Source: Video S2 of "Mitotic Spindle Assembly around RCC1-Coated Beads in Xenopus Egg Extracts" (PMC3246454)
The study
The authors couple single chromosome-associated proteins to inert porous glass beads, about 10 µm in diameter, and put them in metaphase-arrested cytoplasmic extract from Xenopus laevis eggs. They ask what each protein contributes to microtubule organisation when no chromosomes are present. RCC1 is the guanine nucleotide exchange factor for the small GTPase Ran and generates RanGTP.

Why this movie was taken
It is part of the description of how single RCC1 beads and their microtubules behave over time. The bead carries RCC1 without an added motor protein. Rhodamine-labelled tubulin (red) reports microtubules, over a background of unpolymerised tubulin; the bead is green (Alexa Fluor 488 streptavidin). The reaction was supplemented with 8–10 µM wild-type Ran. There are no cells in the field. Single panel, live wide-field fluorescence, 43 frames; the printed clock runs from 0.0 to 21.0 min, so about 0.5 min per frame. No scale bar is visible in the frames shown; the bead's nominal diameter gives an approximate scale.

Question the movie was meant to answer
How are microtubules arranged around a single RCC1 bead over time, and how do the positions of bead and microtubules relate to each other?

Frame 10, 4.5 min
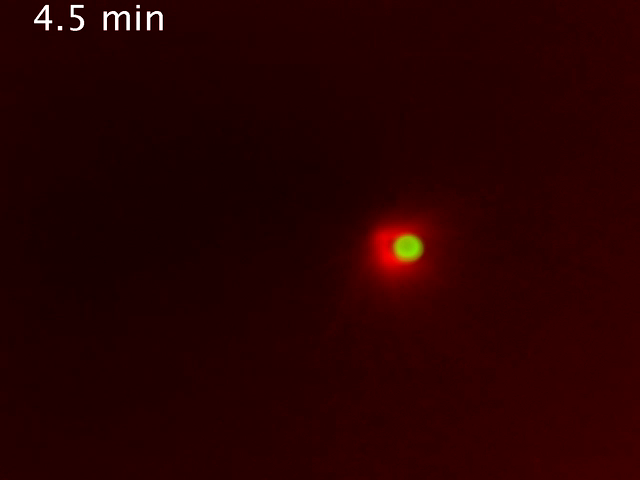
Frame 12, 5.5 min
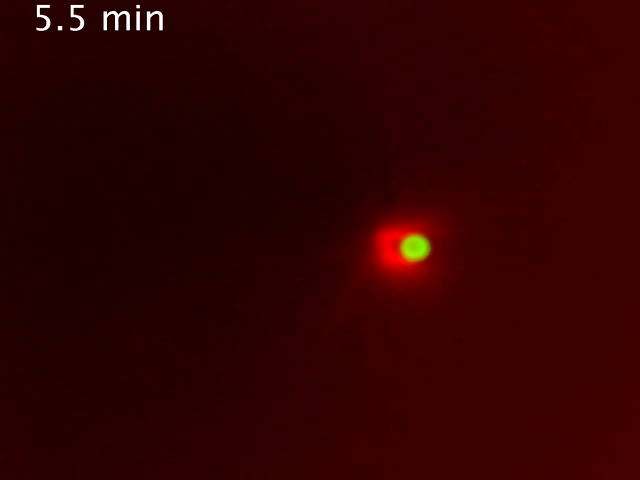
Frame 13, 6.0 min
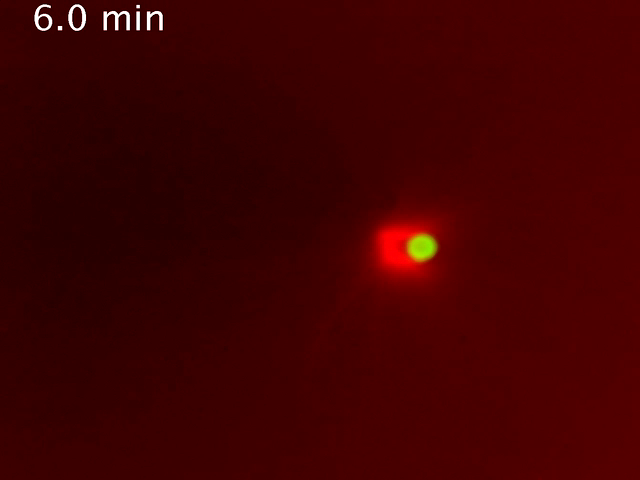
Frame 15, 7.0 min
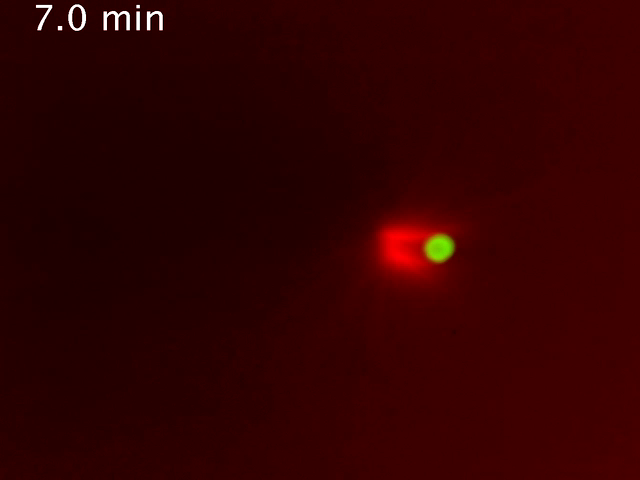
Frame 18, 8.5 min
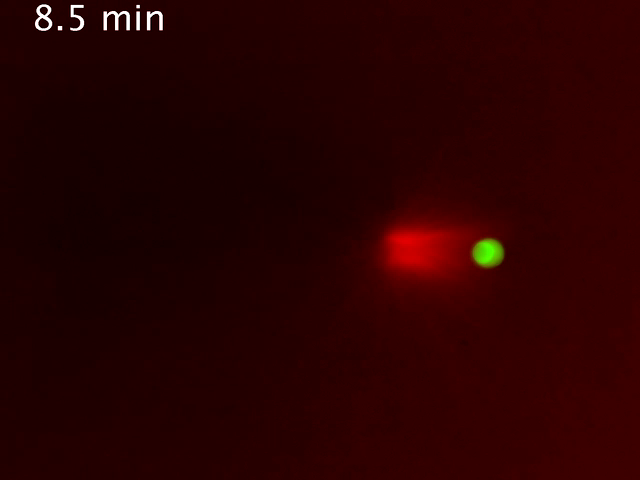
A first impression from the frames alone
The bead breaks out gradually from a slow drift, then holds a nearly constant speed as its tubulin trail thins and lengthens. Seen: the bead creeps at roughly 1 µm/min to about 4.5 min. Its steps then grow from frame to frame between about 5 and 7.5 min. After that it holds roughly 8-11 µm/min (scale from the nominal bead diameter) until it meets the field edge. The speed stays in that range while the bead-pole distance grows from about three and a half to five bead diameters, the polymer next to the bead becomes sparse, and the pole goes from nearly fixed to following. Inference: a gradual speed-up followed by a plateau suggests a positive-feedback escape. One form would be that asymmetric polymer moves the bead, and the moving source deepens the asymmetry, as in actin-comet symmetry breaking. The plateau would then be set by a kinematic limit, such as motor velocity or plus-end growth rate, rather than by the amount of polymer. The notes give the speeds but not the shape of the onset or its insensitivity to array length. Alternatives are a change in extract flow, or release of the bead from an attachment to the glass.

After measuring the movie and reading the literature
Protein-coated bead accelerates smoothly, then holds steady speed
In one movie, a bead that makes microtubules first drifts together with its microtubule cluster, then speeds up smoothly over about three and a half minutes and leaves at a roughly steady 8–10 µm per minute, while the cluster's pole later starts to follow it.

Tests that would decide the cause (inert beads nearby, slower plus-end growth, Xkid or dynein removal, more monopoles) are absent from these movies, and the one related case does not support a fixed top speed: in S1 the RCC1 bead's half-swings peak anywhere from about 2.4 to 6.1 µm/min, 0 of 9 with a plateau. What follows rests on one bead.

The motion has the shape the first reader described. For 3.5 minutes the bead moves about 1 µm/min, speeds up over roughly the next 3.5–4 minutes, and then travels at 10.05 ± 1.04 µm/min with no trend, though with a real dip, until the field edge. The Fig. 3C scale bar suggests values about 20% lower. A single step is rejected, but the onset fits a quadratic better than an exponential, so its shape is no evidence for feedback.

Tracking the pole changes the meaning. During the creep the rear edge moves the same way, slightly faster, so the bead is carried with its aster. At breakout the pole stays near 1.2 µm/min while the bead leaves, which argues against bulk flow; bead sharpness is unchanged up to frame 16, giving no sign of lift-off. After about 10 minutes the pole accelerates. Bead speed relative to the pole then falls from about 10 to about 1 µm/min by the pole star and the half-maximum edge, but a 30% edge threshold shows no such late fall. The steady lab speed is therefore probably not steady growth of the array.

Polymer and front/back asymmetry drop after 8–9 minutes without slowing the bead. Trail texture is mostly slower than the bead in one measurement and near bead speed next to the bead in another, so a laid-down trail is only suggested. Peak speed is close to the 10.8 µm/min plus-end growth used for egg extract elsewhere. I infer that assembly at the bead drives it near that rate, about 45% likely; collective gel movement late on, or motors on the bead, remain open. The array was one-sided from frame 1 and asymmetry rises with speed, not before it.

The source paper reports the unidirectional run, pushing trail, Listeria comparison and symmetry-breaking idea and shows frames of this movie, without a speed plot. Actin-propelled beads are the known parallel. What is left is a kinetic description of one bead, useful as a reason to track more monopoles beside inert beads.

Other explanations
1. Late speed partly collective or contractile (pole, fibres and trail carried in a moving gel): about 0.25 as main cause of the late plateau, low for onset. For: the pole accelerates towards bead speed; a bright spot far behind moves towards the pole in frames 27–33 and back after about frame 35 (template scores fall to 0.55); wide-window texture near the bead moves nearly with it. Against: band-passed mid-trail texture is slower than both ends; pole is slow throughout onset.

2. Plus-end-directed motor transport at the bead: about 0.15. The paper did not detect association of specific extract proteins (unpublished data) but does not rule out extract factors. Speed alone cannot separate this from polymerization.

3. Release from glass: about 0.07. Against: a step is rejected; the bead already drifts with the aster; edge width 4.4–4.5 px and radius are stable in frames 8–16. The change in edge width at frames 17–20 (5.9–6.7 px) coincides with green saturation but a focus change there is not excluded. Gradual loss of adhesion is not excluded.

4. Bulk extract flow for the entire event: about 0.05. Against: bead and pole edge only 20–30 µm apart differ by about 9–10 µm/min at 8 min. No flow marker was usable: background correlation failed and the near-static dark spot is probably dust.

5. Actin-style elastic shell rupture: about 0.03. No closed symmetric shell and no rupture step is seen; the spike then decline in pole-frame speed would fit it loosely.

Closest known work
Nearest: PMC3246454 (source, opened): same event, pushing model and symmetry-breaking idea. Left as new: only the speed-time course of this one bead and of its pole.
PMC2738636 (opened): actin-propelled beads; a velocity spike at symmetry breaking in silico, then smooth (<25% variation) or pulsatile motion. Same kind of event; differs in polymer, purified system and shell rupture.
PMC10881172 (opened): RanGTP asters in egg extract with slow dynein-driven inward movement; plus-end growth 0.18 µm/s used in simulation. No bead, no propulsion.
PMC7759381 (opened): asters, organelles and F-actin co-move as a gel at up to 7 µm/min; bears on the following pole, but centrosomal asters between mitosis and cytokinesis.
PMC2664963 (opened): DNA beads in mouse eggs move poleward at 0.24–0.28 µm/min; opposite direction, far slower.
PMC2737101 (actin commentary): seen in search results, not opened.

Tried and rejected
Background patch correlation for flow: peaks 0.05–0.23, random shifts, unusable. Dark spot as flow marker: within a few px over frames 10–43, probably fixed pattern. Automated tracking of the S1 chromatin panel failed (blue bead); S4-left and S3-right tracks contain jumps; not used. First S1 speeds used a blurred bead outline and gave a 48 µm spindle; redone on Fig. 3B length. Rear-edge values after frame 29 fail. Wide-window body correlation is dominated by intensity gradients; the band-passed version disagrees near the bead, so trail motion stays uncertain. Exponential onset as evidence of feedback: dropped, since a quadratic fits the onset better.

